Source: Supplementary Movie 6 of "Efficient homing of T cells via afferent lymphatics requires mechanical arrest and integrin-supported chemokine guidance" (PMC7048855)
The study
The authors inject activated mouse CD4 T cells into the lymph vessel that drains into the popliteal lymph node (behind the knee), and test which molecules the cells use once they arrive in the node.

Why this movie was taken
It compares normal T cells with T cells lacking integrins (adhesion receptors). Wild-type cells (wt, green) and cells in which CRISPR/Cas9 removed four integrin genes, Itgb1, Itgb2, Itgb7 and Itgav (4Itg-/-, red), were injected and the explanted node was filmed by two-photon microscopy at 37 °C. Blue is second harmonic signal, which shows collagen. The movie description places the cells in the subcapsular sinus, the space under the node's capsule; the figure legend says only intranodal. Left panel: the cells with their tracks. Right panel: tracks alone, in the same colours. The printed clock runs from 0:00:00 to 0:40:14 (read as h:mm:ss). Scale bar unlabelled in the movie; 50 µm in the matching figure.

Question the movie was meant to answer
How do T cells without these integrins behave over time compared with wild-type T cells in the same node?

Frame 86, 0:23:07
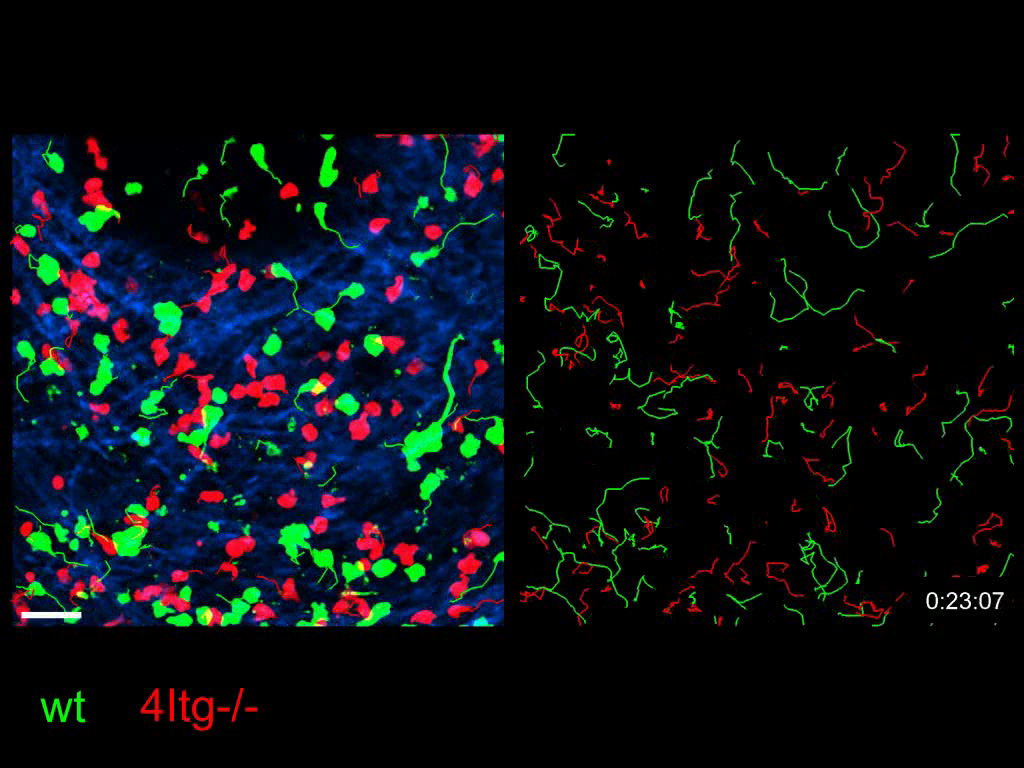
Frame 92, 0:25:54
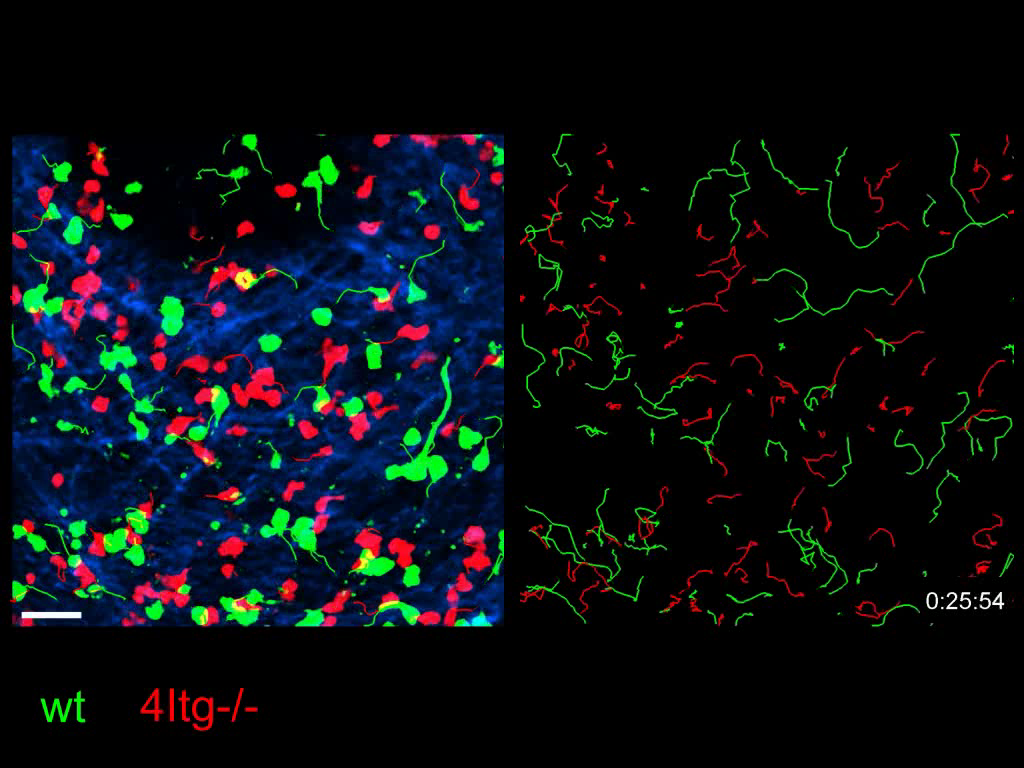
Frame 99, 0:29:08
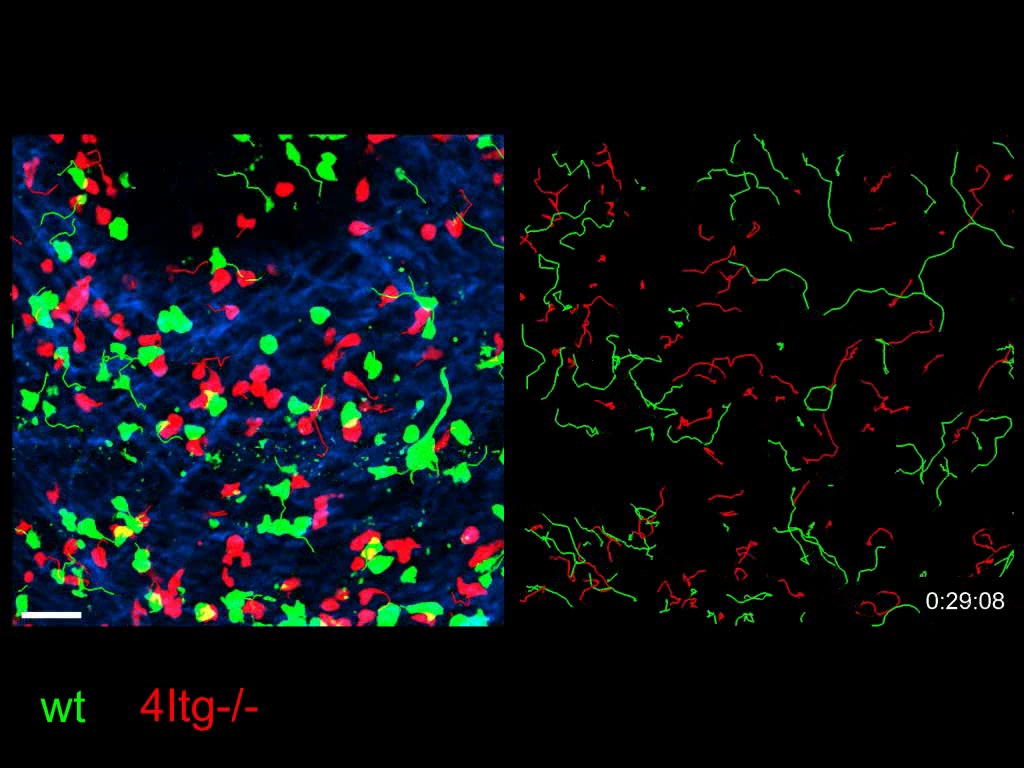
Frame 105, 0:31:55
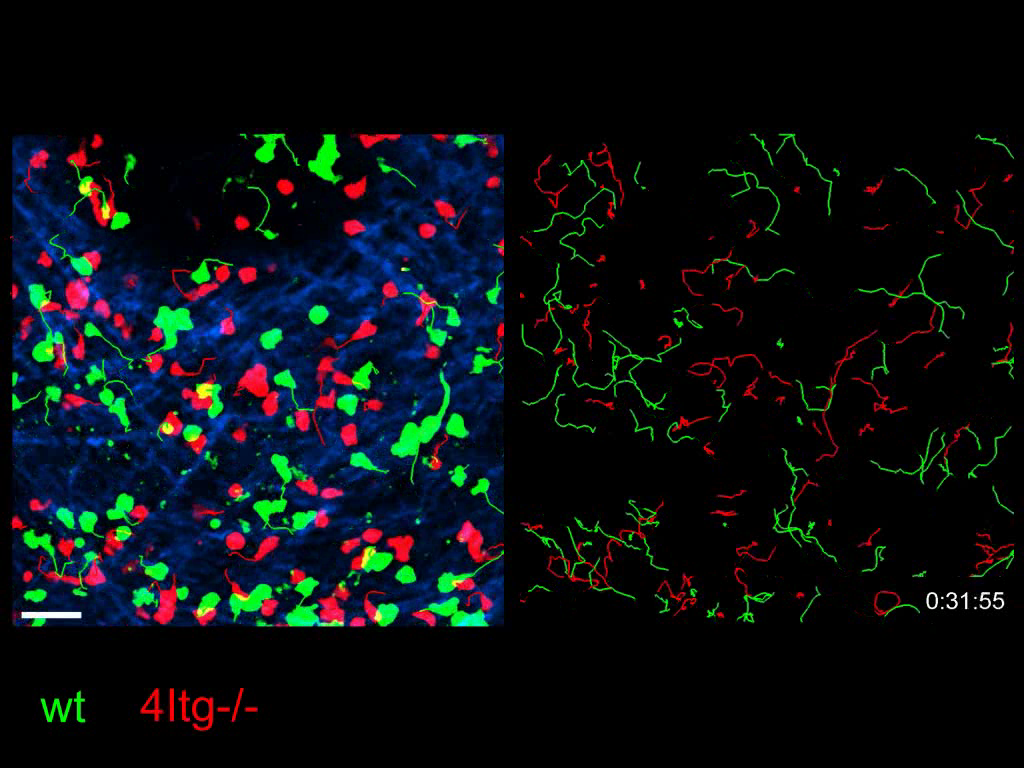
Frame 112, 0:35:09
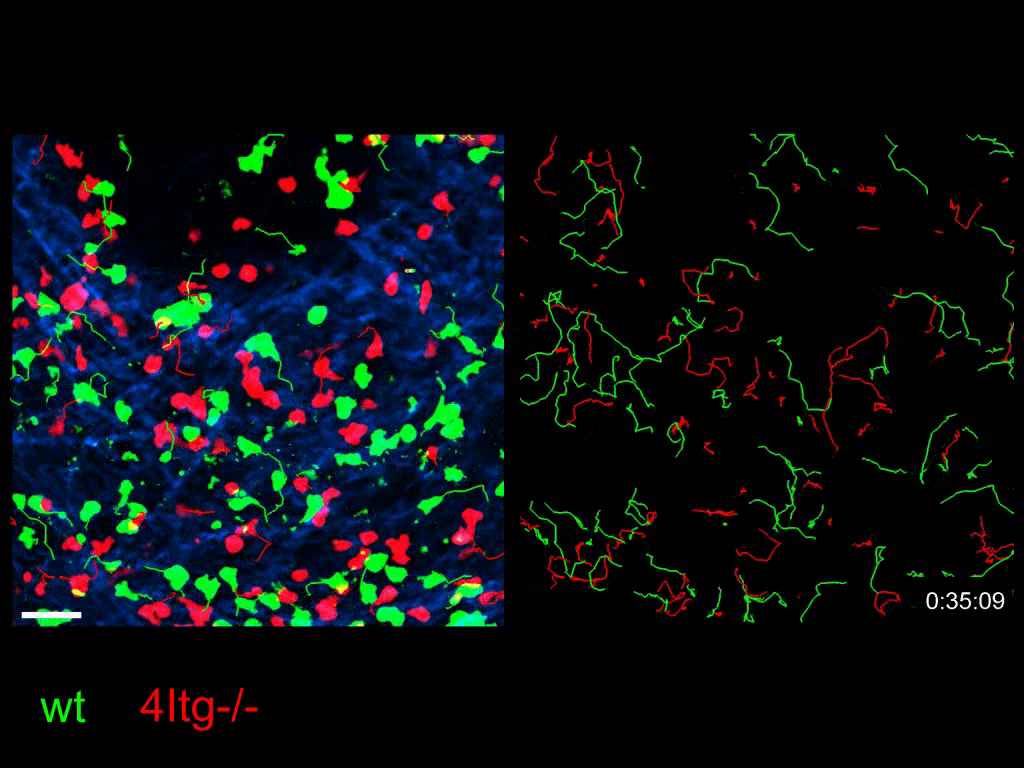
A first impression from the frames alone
A wild-type cell breaks its own rear in stages, leaves a labelled piece, and then builds a new axis. Seen: the tail thins behind its tip, a small labelled piece stays behind while the rest recoils (about frames 88-92), the cell still stretches to about 110 µm if the bar is 50 µm, a second tail portion separates around 111-112, and the remainder fragments by 118 while the bulk forms a lobe and arm. Known: T cells unable to release LFA-1 can grow long tails that rupture in culture. Inference: serial rupture at more than one hold, survived by the cell, may be a way to escape retention in tissue and deposits T cell membrane on the stroma.

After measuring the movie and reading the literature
T cells leave stuck rear tips behind
In one lymph-node movie, three T cells of the green-labelled population, one with a tail of roughly 100 µm, each left a small round piece where the rear had been held; repeated breaking of one cell, its cause and even the genotype of these cells are not established.

What could not be tested comes first. There is no integrin or membrane label, no raw depth data, and the genotype key is disputed: Fig. 8e shows the field of movie frame 37 in the same colours with the opposite key, and by vector design green would be the integrin-deficient cells. Longer green tracks favour the movie's key. I leave this open, so no claim about wild-type cells or integrins is made.

What is seen: a green cell moves down the right of the field while the tip of its tail stays put for about ten minutes, reaching about 119 µm at frame 96 if the bar is 50 µm. Its tail thins beside the tip and from frame 91 shows a gap at background level in all 15 frames in which the piece can be followed. The piece stays fixed to the tissue through frame 101 and was visibly the tail tip before, so it is not debris. The remaining tail draws back slowly rather than snapping.

Of three separations claimed or implied, only this one is confirmed. The gap at 111-112 fills again while the upper segment shrinks in place; a gap at 74-75 also closed. A last piece at 118-123 probably separates and then dwindles. The body merges with neighbours at 98-104, so the "new axis" may involve another cell.

A search for lasting specks found two more green cells in this movie that neck and leave a rear piece, at (182,480) and (220,277), making three cells. Their necks are short, so the 100 µm tail is a single case, but loss of a rear tip is not. No clear case was found in Movies 5 and 7 among 12 specks viewed. Many specks were already present before a cell touched them, and speck and protrusion counts gave no consistent genotype difference.

The likeliest account is failed rear release. This is known in culture: calpain-blocked T cells stretch, rupture and shed LFA-1 clusters; Mst1-deficient T cells grow long uropods; neutrophils stretch at vessel walls. What is left as new is the tissue setting, the absence of drug, and the persistence of the pieces. Mechanical trapping would look the same.

The paper plots tracks only; I found no mention of tails or pieces in the passages read. Conclusion: rear-tip loss in three green cells of one movie is supported; serial rupture, escape as a function, and any role of integrins are not.

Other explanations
1. Thin tether below detection after frame 91: about 12%. For: gaps at 74-75 and 111-112 reclosed. Against: 15 frames at background and a widening gap.
2. Pre-existing debris: under 5% for the index piece (it is the tail tip in frames 86-90), but common elsewhere: several viewed specks were there before the cell passed, including the Movie 7 speck at (300,155).
3. Events at 111-118 are fading, refocusing or slow retraction: about 60% for that stage.
4. Mechanical trapping between collagen strands or sinus cells instead of adhesion: 40-50%, not separable here.
5. Later arm and lobe are partly another cell: about 45%.
6. Green cells are the integrin knock-outs, not wild type: about 40%. Fig. 8e shows the same field as movie frame 37 with the SAME colours but the opposite key, Ctrl red and 4Itg-/- green. Supplementary Fig. 9 puts dTomato in controls and eYFP plus Cerulean in 4Itg-/- cells. For green = wt: the movie key, and longer drawn green track fragments (mean extent 30.4 against 22.8 px, median 23.3 against 18.4), the direction the paper reports for controls. Also Fig. 8d's key disagrees with the vectors in Supplementary Fig. 10, so the figure keys may be what is reversed. Blue excess inside green cells does not reveal Cerulean, uninformative.
7. Dying cell fragmenting: about 10%; the body keeps changing shape to the end.

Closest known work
Nearest, opened: PMC2994845. Human T lymphoblasts on ICAM-1 with calpain 2 blocked stretch until forward movement ruptures the link, shedding LFA-1 clusters. Same: held rear, elongation, rupture, piece left. Left as new: a lymph node instead of a dish, no drug, a tail near 100 µm, and a piece followed for over 5 min (over 20 min in a second cell). Control T cells there detached normally.
PMC4136924, opened: a fraction of Mst1-hypomorphic mouse CD4 T cells formed long uropods on ICAM-1 and no wt cells did. Same: long tail. Differs: in vitro, mutant.
PMC10431918, opened: neutrophils leaving vessels in vivo stretch before the uropod lets go; cites Hyun 2012, which I did not open. Differs: neutrophils, vessel wall.
Seen only as openings: PMC11473597 and PMC9786993 (migrasomes), PMC13694715.

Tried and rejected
Drift is smooth and small and does not make the gap. Repeated frames: only the title frames are identical. Display saturation limits width and tether measurements.
Genotype comparison of thin parts of 45 px or more (every third frame): 18 of 1693 green against 5 of 2077 red objects in Movie 6, 22 of 1353 against 16 of 1420 in Movie 5, 6 of 750 against 8 of 1055 in Movie 7. Rejected: repeated counts of one cell, touching cells, and Movies 5 and 7 do not show the Movie 6 excess.
Persistent small specks, and those first seen at a larger same-colour object: Movie 6 green 19 of 42, red 1 of 6; Movie 5 green 6 of 22, red 15 of 75; Movie 7 green 5 of 27, red 2 of 12. The detector found the index piece (start frame 90). The green excess of Movie 6 is reversed in Movie 5, so speck counts do not support a genotype effect. Of 13 green and 1 red Movie 6 candidates viewed, 3 green were clear rear losses; the rest were pre-existing, ambiguous or not rear losses. My first report said no repeats and did not search Movie 6 itself; this corrects it.
Cerulean in green cells by blue excess: medians -4.1 green and -0.8 red in Movie 6, no signal.

